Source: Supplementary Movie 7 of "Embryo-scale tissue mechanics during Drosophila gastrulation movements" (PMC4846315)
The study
The authors film whole living Drosophila embryos by multiview light-sheet microscopy (MuVi-SPIM) during early gastrulation, and use mutants, laser manipulation and modelling to ask how different parts of the embryo take part in mesoderm invagination.

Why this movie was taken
Other folding and tissue movements, at the head (cephalic fold) and the posterior end (posterior midgut primordium), occur at about the same time. To assess their effect, the authors used bnt embryos, from mothers homozygous for bicoid, nanos and torso-like, in which these are abolished but dorso-ventral cell fates are unaffected. Left, wild type (WT); right, bnt. Each panel is one cross-section at half embryo length taken from a fused 3D stack. Grey signal is a membrane label showing cell outlines (Gap43::mCherry in the paper's wild-type imaging; the listed bnt stock carries Resille::mCherry). Printed clocks run from about -10 to 29 min, about 22 s per frame; 0 min is when ventral cells have reduced their apical surface by 20% on average. Scale bar length is not stated for this movie.

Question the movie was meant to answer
How does the epithelium change over time in a bnt embryo, compared with wild type?

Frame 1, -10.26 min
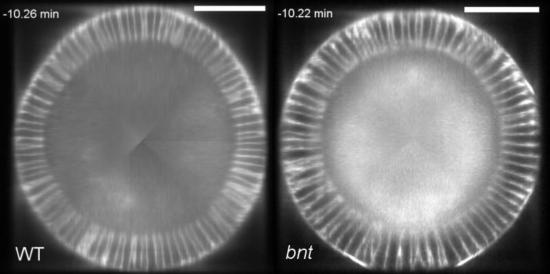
Both embryos are still a closed tube of epithelium, one cell thick, wrapped around the yolk and held in by the stiff vitelline envelope. The membrane label outlines tall, narrow cells, apical ends outward and basal ends toward the yolk. No flattened, constricted or indented sector marks the ventral side yet, so the future mesoderm cannot be told from its neighbours by shape. At this stage the lateral membranes are probably finishing their inward growth as cellularization ends, though one frame cannot show whether they are still lengthening.

From other work, Dorsal activates Twist and Snail in ventral cells, which then recruit apical myosin through Fog and Rho signalling. Those cells constrict, lengthen, then shorten and widen basally as they fold inward, while lateral cells move ventrally and dorsal cells stretch.

The *bnt* embryo keeps this dorso-ventral programme but lacks the head and posterior folds. If mid-embryo mesoderm still folds normally, those movements are not essential to it; differences in timing or tissue spread would suggest mechanical coupling along the body axis.

The starting architecture is shared. The *bnt* layer looks somewhat thicker, perhaps from slightly different staging or genotype; its brighter yolk may only reflect labelling or imaging differences.

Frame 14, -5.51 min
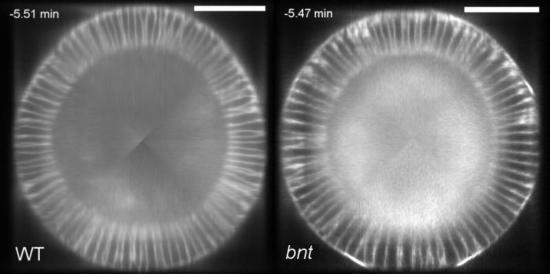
The wild-type cells are still growing taller: the lateral membranes push further into the yolk all around the circumference, deepening the layer by roughly a fifth while its outer surface stays against the envelope. This supports the earlier guess that cellularization is finishing. The advance is gradual and occurs dorsally, laterally and ventrally, so it looks like general membrane growth rather than mesoderm-specific lengthening. In other work, this late growth relies on delivery of internal membrane to the cell surface, while actomyosin at the advancing front later narrows the cell bases; neither is labelled here.

The *bnt* cells lengthen too. Their basal front advances steadily as a thin line of membrane, best seen laterally and dorsally where a darker zone separates it from the bright yolk. Laterally, the added height is close to wild type, but because *bnt* cells started taller it amounts to only about a tenth to a sixth of their height. The layer therefore stays thicker than wild type, through earlier development at the start, genotype or both.

Neither embryo shows a distinct ventral flattening or furrow. Any early apical myosin recruitment has not yet visibly reshaped the presumptive mesoderm.

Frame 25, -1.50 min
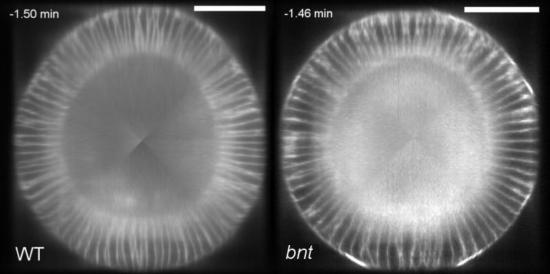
Wild-type cells keep lengthening into the interior right up to the start of constriction, by roughly another fifth laterally and somewhat less dorsally, at a steady pace. With the outer surface held at the envelope, the yolk compartment shrinks as the advancing membranes enclose more of the cytoplasm around it. The lateral walls gain at least as much height as the rest, so this still looks like the end of cellularization rather than lengthening driven by mesoderm constriction.

The *bnt* epithelium is still growing as well, by about a tenth. Its basal front moves inward on the lateral and dorsal sides without stopping, although ventrally it is lost against the bright yolk. Wild type is catching up: the two layers now have similar depth dorsally, while *bnt* cells remain somewhat taller laterally. Both embryos thus reach constriction before cellular growth has finished.

Time zero is defined by a 20% mean loss of ventral apical area, so apical myosin is probably already pulling in ventral cells. Neither section shows a convincing furrow: weak or uneven constriction can precede visible bending, and narrowing along the body axis would be missed in this plane.

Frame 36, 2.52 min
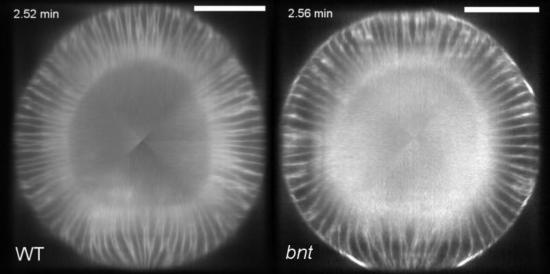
The presumptive mesoderm now starts to change shape in both embryos. Around the ventral midline, the lateral membranes, roughly parallel before, lean together toward the outer surface and spread apart toward the yolk, so the cells become wedges with narrow apices. This builds gradually across time zero, as expected if apical actomyosin is shrinking the outer ends while the cell bodies keep their volume; myosin itself is not labelled. Neighbouring membranes also tilt toward the midline, suggesting that the constricting cells pull on them. No deep furrow has formed yet.

Cells still lengthen all round in both embryos, so general growth and constriction overlap: wild-type lateral walls gain about a sixth, and the *bnt* basal front advances by roughly a tenth laterally and rather more dorsally. In *bnt*, the ventral basal limit also retreats inward and flattens. Because the rest of the layer is deepening too, this cannot be assigned to mesoderm constriction alone, and yolk brightness blurs that edge.

*bnt* ventral cells therefore begin constricting without the head and posterior folds. Because zero is set by constriction, the shared onset cannot show equal developmental timing.

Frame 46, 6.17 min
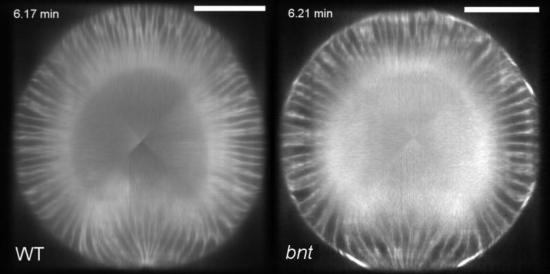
Apical constriction intensifies and gathers toward the ventral midline in both embryos. The wild-type mesoderm's lateral membranes now fan out from a small bright focus at the outer surface, where shrinking apices crowd membrane together. The *bnt* cells form a similar but looser fan, still without a deep furrow.

The ventral cells also reach further into the yolk, with the *bnt* mesoderm pushing inward between brighter ventrolateral shoulders. Since cytoplasm is nearly incompressible, constricted apices probably drive it basally and lengthen the cells; in other work, this precedes the shortening that helps internalize them. Wild-type lateral height has almost levelled off, with only modest dorsal gain, so ventral elongation now looks less like general cellularization.

Flanking membranes curve toward the midline, and some *bnt* ventrolateral cells look wider near their apices, consistent with being pulled and stretched. Constriction therefore progresses without head or posterior folds, but the looser *bnt* fan could reflect genotype, embryo variation or slightly oblique sectioning.

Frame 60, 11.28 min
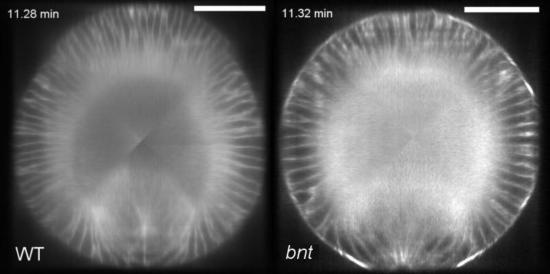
The wild-type mesoderm moves from apical constriction to invagination. A shallow notch opens over its crowded apices at about 7 min; the apices then sink as a bright focus, faster after about 8.5 min. The membrane line between that focus and the surface probably marks the apposed walls of a narrow furrow. The basal side swells into the yolk as a dome but advances less than the apices, suggesting that the elongated cells are beginning to shorten. In other work, wild-type mesoderm switches from lengthening to shortening about 9 min after gastrulation begins (PMC8896829).

Wild-type flanking cells form opposite fans, basal ends bunched and apices spread, as if stretched and drawn toward the closing furrow. Lateral cells have stopped lengthening, while the dorsal layer is still deepening, by about a seventh, so dorsal stretching has not yet thinned it.

*bnt* mesoderm also keeps constricting: its apices gather into a shallow, broad cluster and a basal dome rises into the yolk. It resembles wild type a few minutes earlier. Folding therefore starts without head and posterior folds, but more slowly here; lost axial coupling, genotype or embryo variation could explain the lag.

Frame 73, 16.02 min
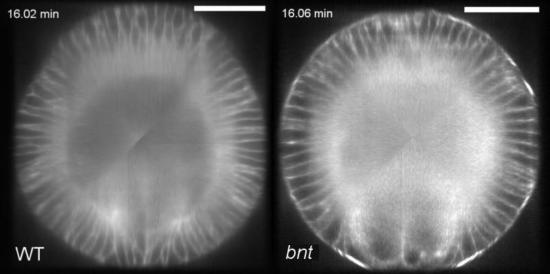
The *bnt* mesoderm now invaginates. Its apices first tighten into a compact bright focus close to the surface until about 13 min, then move inward within the next minute, leaving a membrane line that deepens along the midline by 16 min. The mesoderm cells become two dark lobes on either side of it, probably the walls of a folded furrow. Flanking cells bunch basally and fan apically, as the wild-type flanks did at 11 min. The inward phase starts roughly 4–5 min later than in wild type but then proceeds briskly, so the lag lies mainly in the passage from constriction to internalization. Head and posterior folds are therefore dispensable for furrowing here.

In wild type, the apical focus moves deeper and fades after about 14 min, while flanking cells close over the midline. The rest of its epithelium turns from growing to spreading: from about 11–12 min lateral cells shorten, losing roughly a tenth of their height by 16 min, and dorsal cells become visibly wider. Tissue drawn ventrally could stretch them, but in other work lateral ectoderm also shortens in *snail* mutants that lack mesoderm (PMC8896829). *bnt* lateral height holds steady and its dorsal layer still deepens slightly.

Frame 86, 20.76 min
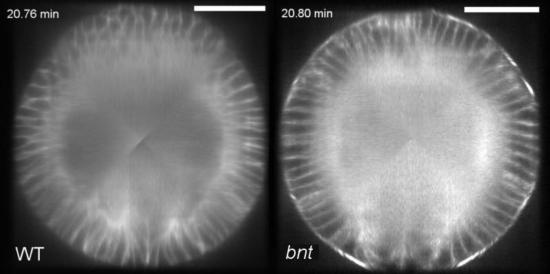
The *bnt* embryo completes most of its internalization, and its ventrolateral cells close in over the midline. The two dark mesoderm lobes lose definition, mostly by about 18 min, while the midline membrane line dims and shortens; the folded cells have probably moved deeper or lost their ordered shape, though scattering and bright yolk could also hide them. The flanking cells lean toward the midline and their bunched bases move about a tenth closer together, as expected if ectoderm is drawn into the space vacated at the surface. Small dark notches remain at the ventral surface; they may be gaps or uneven apices, so sealing cannot be judged.

The wild-type flanks also converge, their bunched bases closing by about a quarter. Its lateral cells go on shortening, the yolk bulges sideways, and dorsal cells lose regularity and look shorter and rounder. Spreading to replace the lost ventral surface could explain this, with early germband extension or mitotic rounding as possible additions. *bnt* cells stay more columnar, but dorsolaterally its basal front begins to retreat from about 17 min, so a weaker and later version of the shortening is starting there too.

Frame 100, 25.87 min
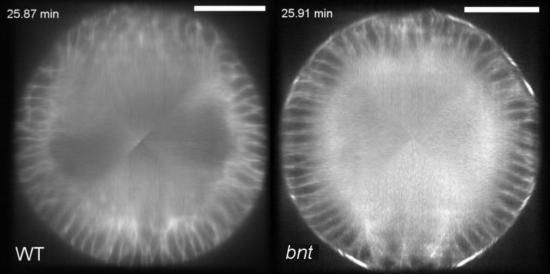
The wild-type epithelium is now remodelling all round rather than only folding ventrally. Lateral cells keep shortening, and the layer thins as the yolk bulges sideways. Dorsal cells lose their columnar order and appear as small, rounded profiles above a deeper hazy zone, while the clearer yolk lobes shift ventrally. Germband extension probably contributes: in other work, lateral cells intercalate and posterior tissue advances over the dorsal side. A single section cannot follow that axial flow, and mitotic rounding remains possible.

Over the wild-type midline, the ectoderm's splayed fans relax toward parallel columns and the gap between their bunched bases narrows, suggesting that the pull of invagination is easing as closure matures. The internalized mesoderm stays unresolved.

The *bnt* embryo changes far less. Its dorsolateral cells become modestly shorter and wider, but the layer remains orderly and the ventral notches persist. A 4–5 min lag alone explains this increasingly poorly, so loss of axial movements probably contributes, although embryo variation is not excluded.

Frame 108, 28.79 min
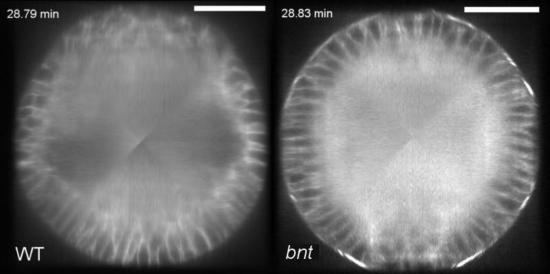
The wild-type ventral ectoderm settles into a continuous sheet over the midline. The bunched bases on either side loosen and merge across the remaining gap, leaving a row of roughly parallel columns. This supports the idea that the pull of invagination has eased. The mesoderm beneath remains unresolved. Lateral cells keep shortening, more on one flank than the other, as the yolk lobe presses toward the surface. Individual ventrolateral profiles change within a minute, consistent with cells flowing through the section during germband extension, though divisions could contribute.

The *bnt* layer stays comparatively static. Dorsolateral cells are slightly wider and shorter, lateral cells remain columnar, and the flanking basal bunches persist with little further approach. The ventral surface between them shows small dark profiles separated by thin membranes, which could be small cells covering the midline or remaining gaps, so whether it has sealed is uncertain.

Overall, *bnt* mesoderm constricts and folds, so the head and posterior movements are not essential for mid-embryo invagination. The later divergence fits the loss of axial tissue flow, but with one embryo per genotype, individual variation could explain the slower folding.

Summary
The embryo internalizes its mesoderm by turning ventral apical constriction into tissue folding, while the rest of the epithelium adjusts around it. From −10 to about 0 min, cells deepen all round in both embryos, consistent with late cellularization; *bnt* starts thicker and gains proportionally less. By 2.5 min, ventral cells in both become wedges, then lengthen into the yolk, presumably because their contents are displaced basally by apical actomyosin contraction, which is not labelled. Wild-type apices begin to sink at about 7 min, and by 11 min a furrow line and basal dome are visible, with flanking cells drawn toward the midline. *bnt* apices tighten until about 13 min, then invaginate, forming a furrow by 16 min. By 21 min both mesoderms have lost clear outlines, through depth, scattering or loss of order. Wild-type lateral cells shorten from about 11–12 min and end near half their peak height; dorsal cells widen by 16 min and later lose columnar order, while ventral ectoderm forms parallel columns by 29 min. *bnt* stays more columnar, shortening modestly and mainly dorsolaterally from about 17 min; its ventral sealing cannot be judged.

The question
The *bnt* epithelium deepens, constricts and folds its ventral mesoderm in much the same sequence as wild type, so head and posterior folds are not essential at mid-embryo. It differs in timing and aftermath: at 11.3 min wild type is invaginating while *bnt* is still a surface fan with a basal dome; by 16 min *bnt* has furrowed. Wild-type lateral tissue begins to thin during its own invagination and remodels strongly by 20.8 and 28.8 min, whereas *bnt* does so later and much less. The movie answers clearly that folding occurs, but only partly whether it is normal: one embryo per genotype, a single section and bright *bnt* yolk leave the delay and final internalization uncertain.

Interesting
1. *bnt* starts constricting on the shared clock but internalizes about 4–5 min later. Another wild-type recording from the same study sinks its furrow on nearly the same schedule as the wild type here, so the lag is probably not due to an unusually fast wild type. Axial coupling may help turn constriction into folding, or this *bnt* embryo or stock may simply be slow. Confidence is moderate for the lag, low for its cause. Test: many embryos, measuring apical area, cell height and myosin, plus laser blocking of head or posterior folds in wild type.

2. Wild-type lateral cells start shortening as the furrow sinks, when germband extension has probably not yet begun; other work finds that extension waits until furrowing is nearly complete and that lateral shortening also occurs in *snail* mutants without a furrow (PMC8896829). *bnt* shortens later and less. Early shortening may therefore be partly ectodermal, with axial flow adding to it later; mitosis is an alternative for the late rounding. Confidence is moderate. Test: three-dimensional tracking with a histone marker, and mutants that block intercalation but keep the folds.

3. *bnt* retains bunched flanking cell bases at 29 min, still closing slowly, while wild-type flanks have merged. Lasting tension, delay or unfinished sealing is possible, though confidence is low because image clarity is limited. Test: longer imaging and laser cuts comparing recoil.

